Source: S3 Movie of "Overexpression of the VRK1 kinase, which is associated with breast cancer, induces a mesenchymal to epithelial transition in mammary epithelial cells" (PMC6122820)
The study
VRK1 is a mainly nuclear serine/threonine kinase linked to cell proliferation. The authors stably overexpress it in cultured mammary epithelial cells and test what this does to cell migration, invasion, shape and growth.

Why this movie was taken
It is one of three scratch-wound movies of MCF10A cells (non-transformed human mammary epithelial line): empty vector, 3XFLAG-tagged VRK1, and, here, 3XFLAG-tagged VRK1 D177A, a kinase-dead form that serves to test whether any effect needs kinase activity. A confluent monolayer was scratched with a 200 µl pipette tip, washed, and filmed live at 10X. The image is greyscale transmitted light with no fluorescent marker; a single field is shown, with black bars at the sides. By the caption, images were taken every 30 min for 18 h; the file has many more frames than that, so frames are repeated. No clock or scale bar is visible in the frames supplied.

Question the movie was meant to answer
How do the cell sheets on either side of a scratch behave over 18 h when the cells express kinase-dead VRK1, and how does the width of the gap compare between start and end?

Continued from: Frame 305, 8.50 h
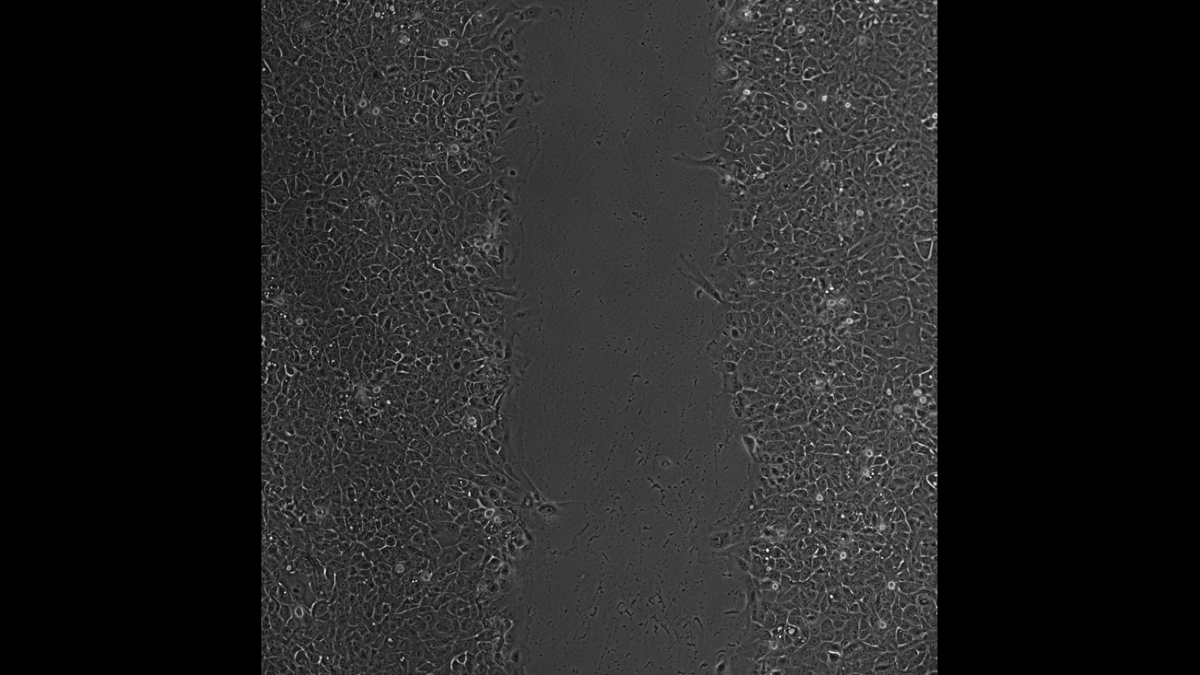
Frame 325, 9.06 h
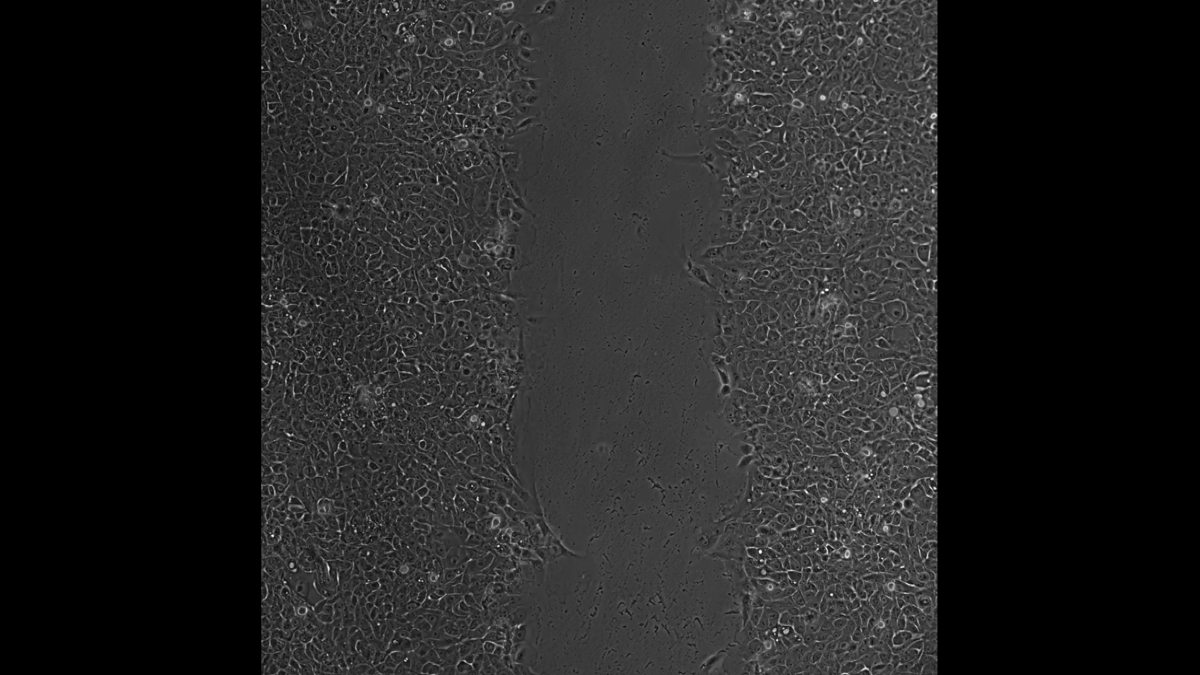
The left sheet is now moving as a connected group along most of its length. Round cells at several heights shift wound-ward, most near the front and least deep inside, while residue in the gap stays fixed, so this is migration rather than drift of the field. Its lower leader group has turned: the fine process has gone, and the tip now points obliquely along the margin, drawing the cells above it into a long, smooth concave edge. Tension along that edge, perhaps from an actomyosin bundle, could steer the leader as much as its own Rac-driven protrusion.

In the opposite sheet, the leaning cell has shortened while a neighbour stretches out behind it, which suggests its rear retracting as a follower is recruited. The slender projection reaches farther, but landmarks move less than on the left. The gap narrows by several percent.

One left-sheet cell gains a bright, crescent-like outline by 8.58 h and loses it by 9.06 h without resolvable daughters, so brief contraction or rounding is as likely as division.

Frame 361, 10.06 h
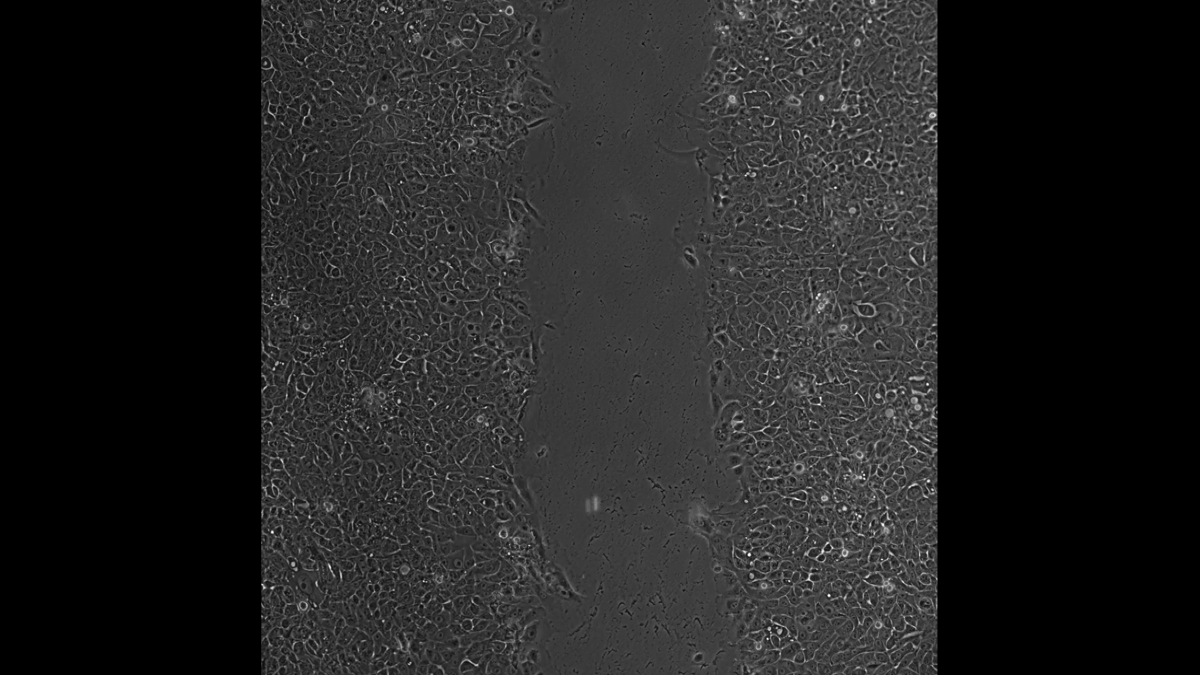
Both sheets are now migrating collectively, and cell bodies are moving into ground their thin lamellae had already claimed. On the left, round cells near the front shift wound-ward more than deep ones, and compact cells fill the margin in the middle. The lower leader group, however, moves mainly along the wound edge, its tip gaining almost no forward ground while cells behind it stretch into line. This supports guidance by edge tension, probably actomyosin-based.

The opposite sheet no longer lags as clearly. Many of its landmarks shift wound-ward, again least deep inside, and border cells fill in around its lower fan. That fan extends by 9.56 h, then looks more compact by 10.06 h, although a blurred floating body partly hides it. The leaning cell has become compact, bright-rimmed and nearly separate from the margin, probably by contraction or weakened junctions, while the stretched follower merges back into the sheet. Individual leaders are thus replaceable.

The gap narrows by somewhat under a tenth. No division is resolved.

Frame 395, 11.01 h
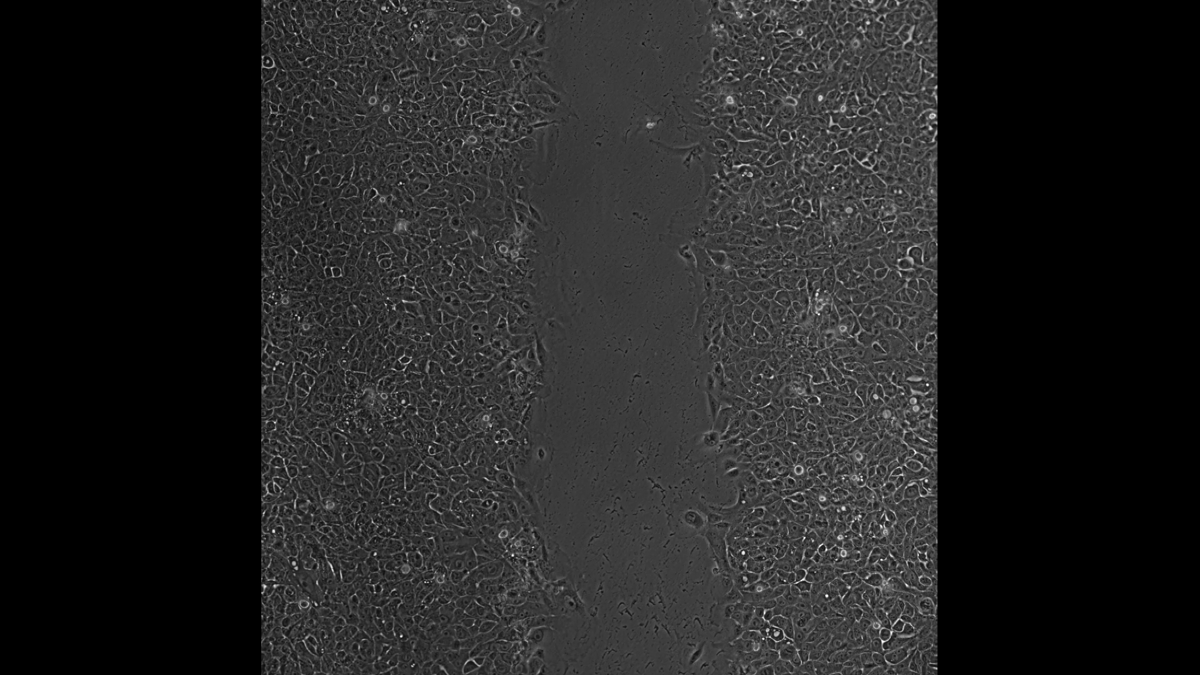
Both sheets keep migrating collectively at an undiminished pace: the single new half-hour image shows the gap about 5% narrower. Cells near the front of each sheet shift wound-ward by roughly a quarter of a cell diameter, and generally less deep inside, so followers stay mechanically linked to the front.

In the opposite sheet, the departed floating body reveals a rounded cell body at the tip of the lower fan, joined to the sheet by a narrow stalk beside a smooth, concave edge. This leader is probably pulling against its junctions, with actomyosin tension along the arc resisting it. Higher up, thin lamella fills a recess behind the slender projection, whose tip and base both advance. The nearly separate former leaning cell edges forward, with a bright-edged cell now directly behind it.

The left leader group again moves mainly along the wound, but its pointed tip has broadened, suggesting renewed spreading.

Low in the gap, an isolated cell that had rounded is spindle-shaped again, consistent with reattachment and spreading. No division is resolved.

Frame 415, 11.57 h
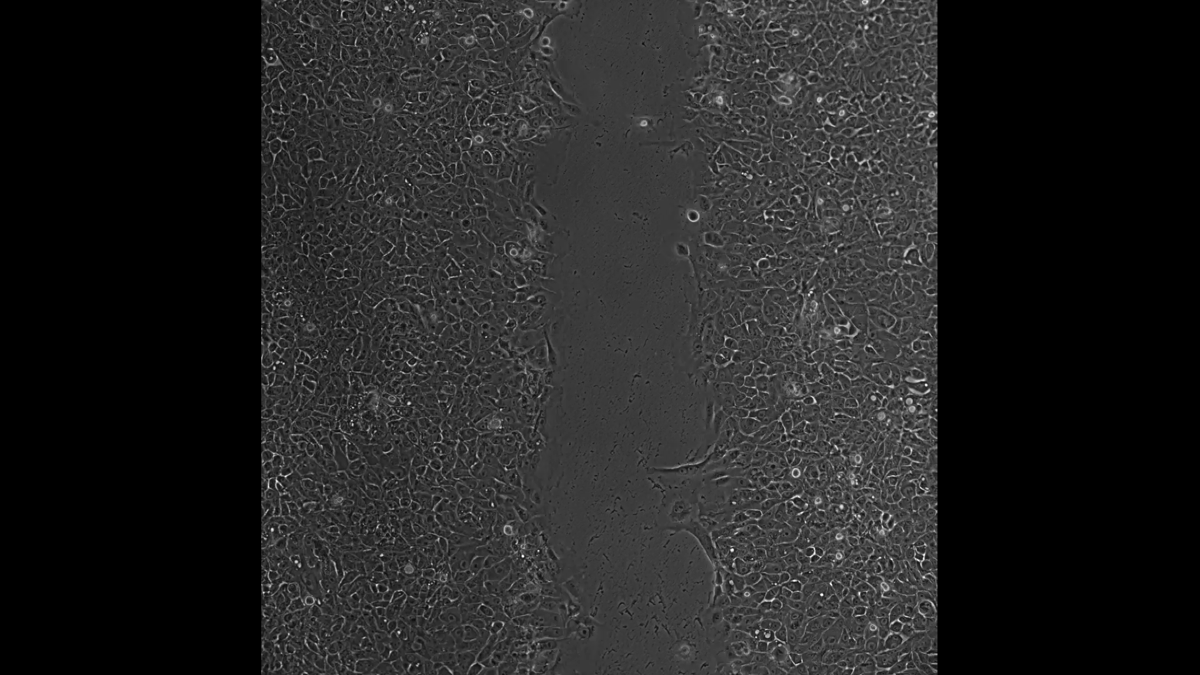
The opposite sheet is turning edge cells into new leaders, so its front advances by recruitment as well as by pulling. In its lower half, the compact edge cell above the rounded leader stretches into a long process by 11.1 h and reaches much farther by 11.57 h. The recess between them has lost its smooth concave edge and fills with lamella and elongated cells. A new taut arc forms below the older leader, probably where actomyosin tension resists its advance. Bridging two leaders like this lets neighbours claim ground without each forming its own fan.

Both sheets still migrate collectively: round cells shift wound-ward, most near the front, and the gap narrows by about a sixth. The left leader's tip is compact again and still moves mainly along the wound, so its renewed spreading was brief.

One border cell in the opposite sheet is now a bright sphere; mitotic rounding or loss of adhesion could explain it. A cell deeper in that sheet has also rounded into a smooth bright sphere, probably entering mitosis. The isolated spindle cell is no longer visible where a blurred round body now lies, so its attachment may not have lasted, or a floating cell hides it.

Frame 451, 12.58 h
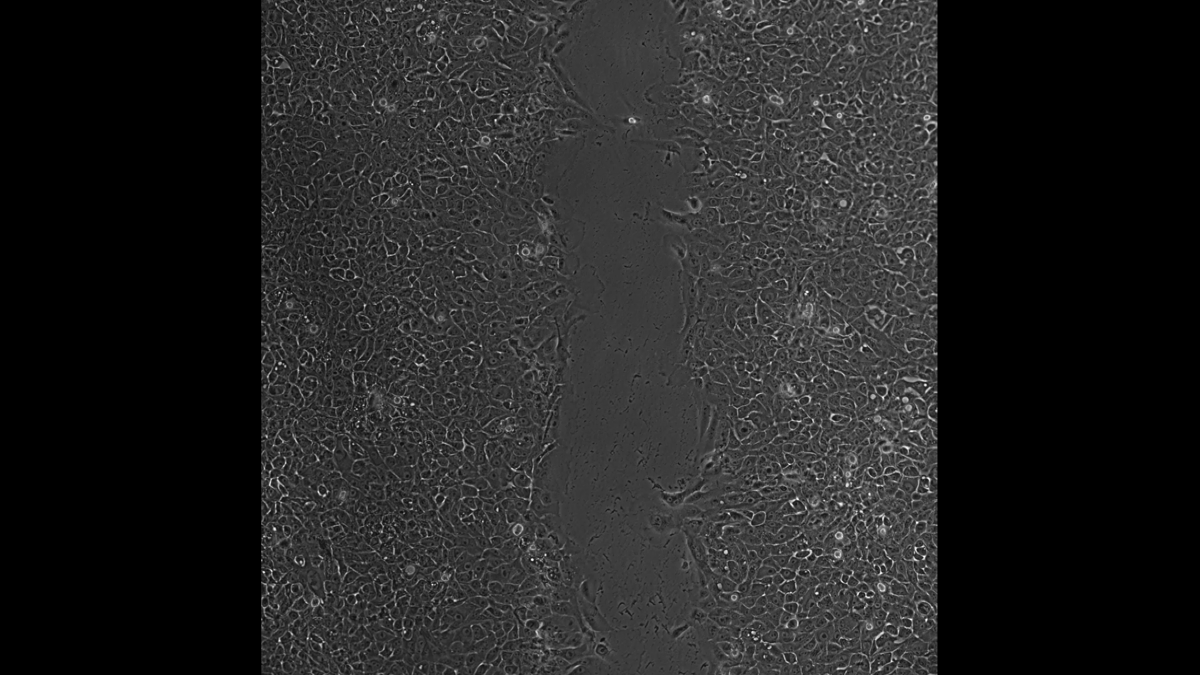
Both sheets are now converging quickly: the gap narrows by about a fifth, and many landmarks shift wound-ward, frontal ones in both sheets most. High on the left margin, the broad lamella has grown a long, tapered extension that almost meets the slender projection opposite, but no contact is visible.

In the opposite sheet's lower half, the new leader withdrew its long process by 12.07 h and is now a compact body, so this leader was short-lived. The older rounded leader flattens by 12.58 h after inching forward. The arc below it straightens and cells fill the recess, suggesting followers' protrusion and crawling have overcome the edge tension. The lower left leader also gains forward ground again.

The bright edge sphere is replaced by a dark, elongated cell beside a smaller bright body, favouring respreading over detachment; division remains possible. Deeper in the same sheet, a bright sphere becomes two equal, touching round profiles at 12.07 h that flatten by 12.58 h. This is the sequence of a dividing cell, so proliferation adds some cells while the wound closes.

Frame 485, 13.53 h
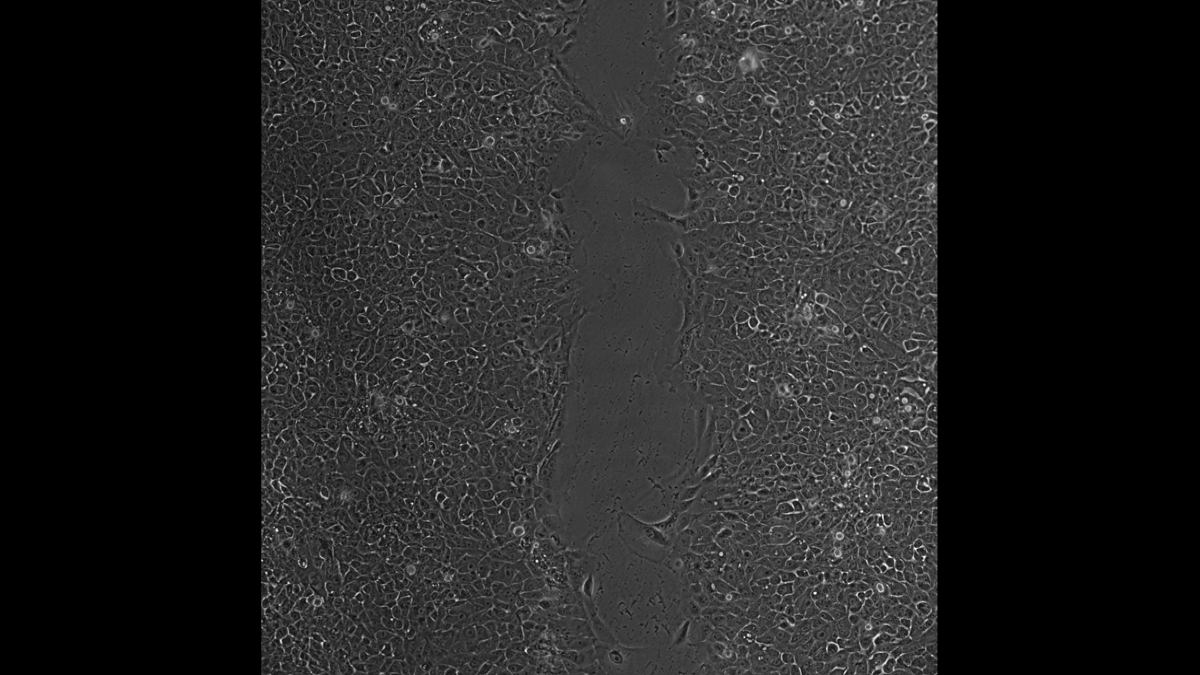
The two sheets are starting to link across the wound, so closure is shifting from advancing fronts toward joining margins. High up, the left sheet's tapered extension and thin lamella from the opposite sheet now appear to meet, and smooth concave edges curve away from the meeting point. Real contact or overlap cannot be told apart at this magnification. If contact holds, new E-cadherin junctions and actomyosin tension along these arcs would probably help draw the remaining pockets closed. Near the bottom, the lower left leader sends a long curved process along the wound, but a bare strip still separates it from the opposite sheet.

In the opposite sheet's lower half, a leader has spread into a broad fan with a taut concave edge, reaching about halfway across. The two earlier leaders cannot be matched to it with confidence. Higher up, the dark elongated cell that appeared beside the former bright edge sphere extends a long process into the gap, while the leaning cell below it stays compact and bright-rimmed.

Cells near the front shift wound-ward along the whole length of both sheets, and the gap narrows by about a tenth in this one half-hour step, less across its middle. Several deeper cells gain rounded bright outlines, consistent with contraction or mitotic rounding; no division is resolved.

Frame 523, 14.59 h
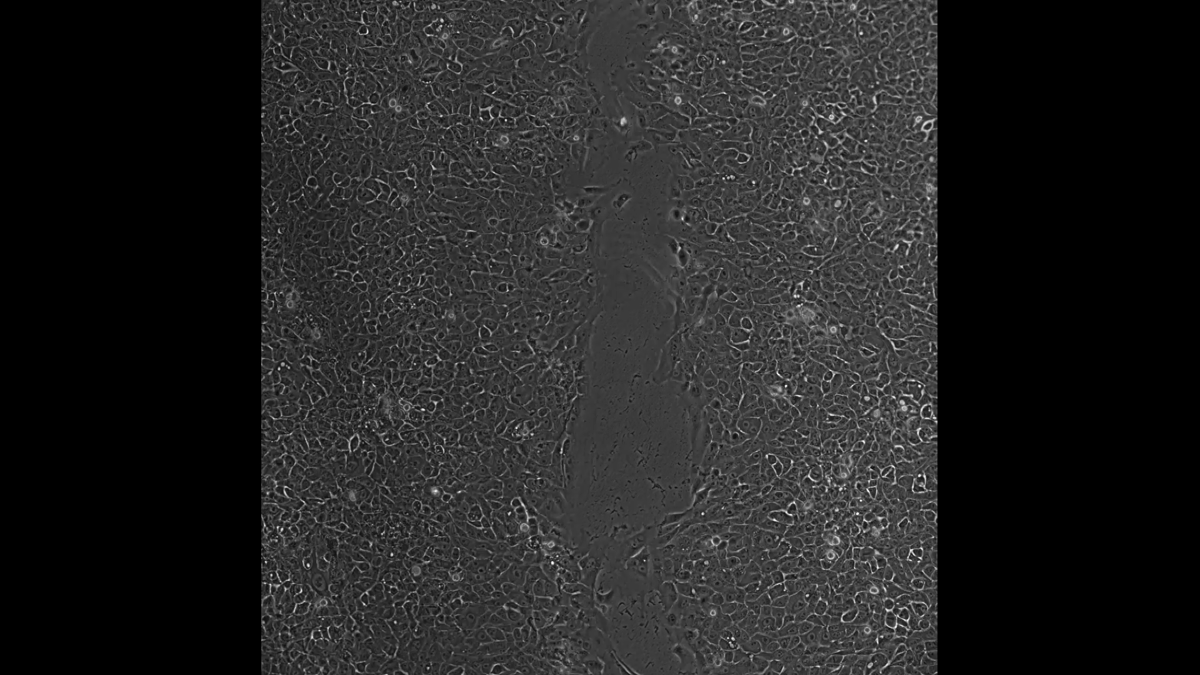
The upper link has held and is being reinforced, which supports real contact over a chance overlap. Cell bodies now occupy both sides of it, and followers in the right sheet lie stretched toward the wound. New E-cadherin junctions and actomyosin tension probably stabilise this bridge, but neither is labelled.

Followers keep a steady pace rather than speeding up, yet the bare area shrinks by about a third in 1.5 h, and its middle by roughly a fifth, as links form and pockets fill. In the lower half, the broad fan turned compact by 13.70 h, yet by 14.59 h cells from both margins nearly span the gap there, probably forming a second bridge.

The elongated cell above the leaning cell shortens, and by 14.06 h a compact cell lies alone in the gap with a bright, rounded cell behind it at the margin. A cell breaking its junctions is likely; division is possible but unresolved. Low on the left margin, an elongated edge cell shows two dark bodies with a bright boundary between them by 13.70 h, a probable division. Streaks across the middle of the gap at 14.59 h resemble the drifting fibres seen earlier, not cell processes.

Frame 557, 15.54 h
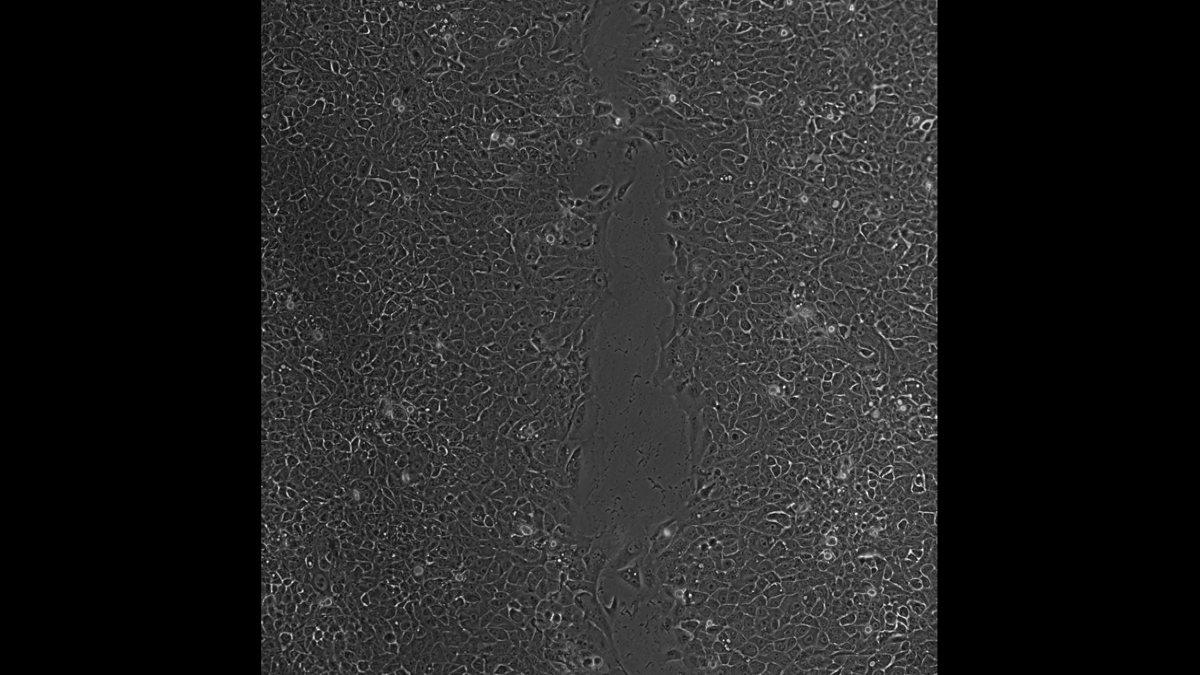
The sheets are consolidating their bridges and splitting the wound into smaller pockets. The second, lower bridge I thought probable now looks established: a flat, spread cell with a visible nucleus lies within it, between margins that nearly met before. Below it, an angular cell stretches across the gap beside a long, smooth arc, probably under actomyosin tension. At the upper bridge, more cell bodies pack the join and a curved edge borders the pocket beneath. These changes appear in one step near 15.07 h.

Between the bridges, both margins advance and the gap narrows by somewhat under a tenth. Frontal cells still move most, but the right sheet's cells beside this pocket shift less than half as far as those across it, so the two sheets no longer share the work equally. The lone gap cell elongates toward the upper bridge, and a left-margin cell closes in, so it may soon be reincorporated.

In the upper left sheet, two round cells flank one's former position: possible division, or a second cell rounding up.

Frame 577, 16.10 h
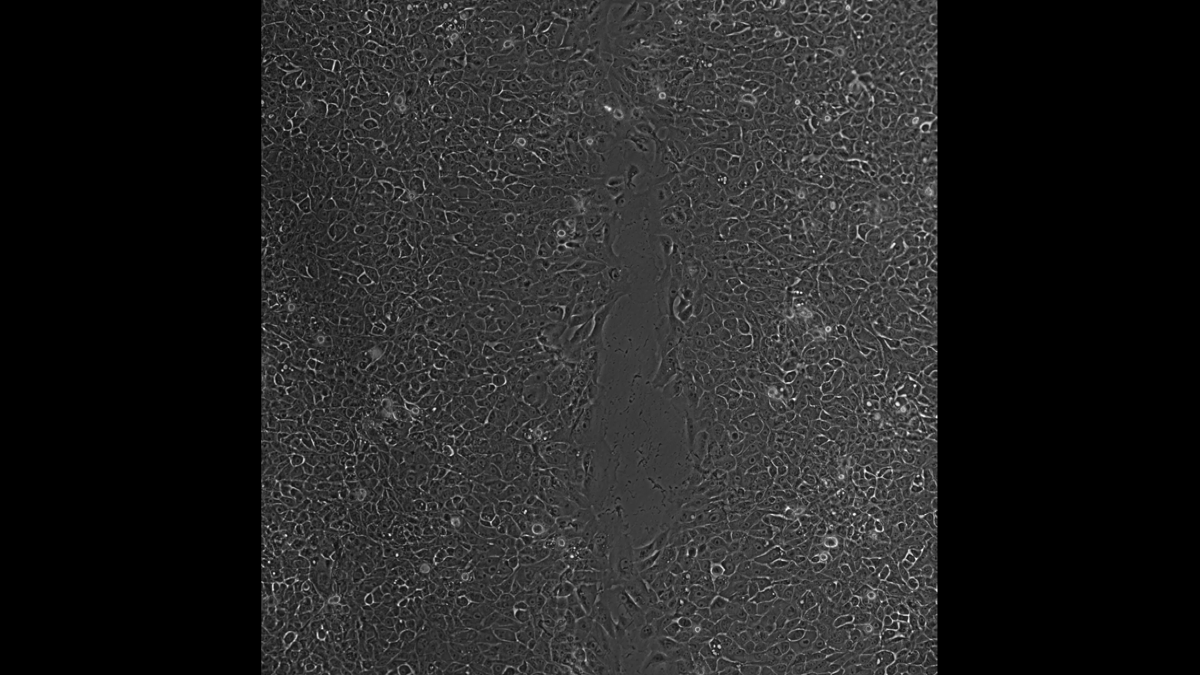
The sheets are closing the wound from its bridged ends inward. Below the second bridge, the smooth arc is gone by 15.62 h, and by 16.10 h cell bodies pack most of the space it bordered. Crawling and spreading cells probably filled this pocket more than any purse-string did. At the upper bridge, the pocket above also fills, and the lone gap cell has moved up against the join with left-margin cells beside it, so reincorporation is under way. Farther down, thin lamella spreads into the channel from the left by 15.62 h, its lower border a smooth arch.

The unbridged mid-gap narrows by roughly a sixth, mostly from the left. Frontal cells there shift wound-ward about four times as far as the deepest ones, and the right sheet beside this pocket moves only about a third as fast. This fits pull still decaying with depth. Bright-edged, elongated cells at the left margin and compact ones opposite suggest local contraction or rearrangement.

In the upper left sheet, two dark round bodies joined under one bright outline appear at 15.62 h and have flattened by 16.10 h, most likely a division. Of the two earlier round cells there, only one remains distinct, so that pair was probably not one.

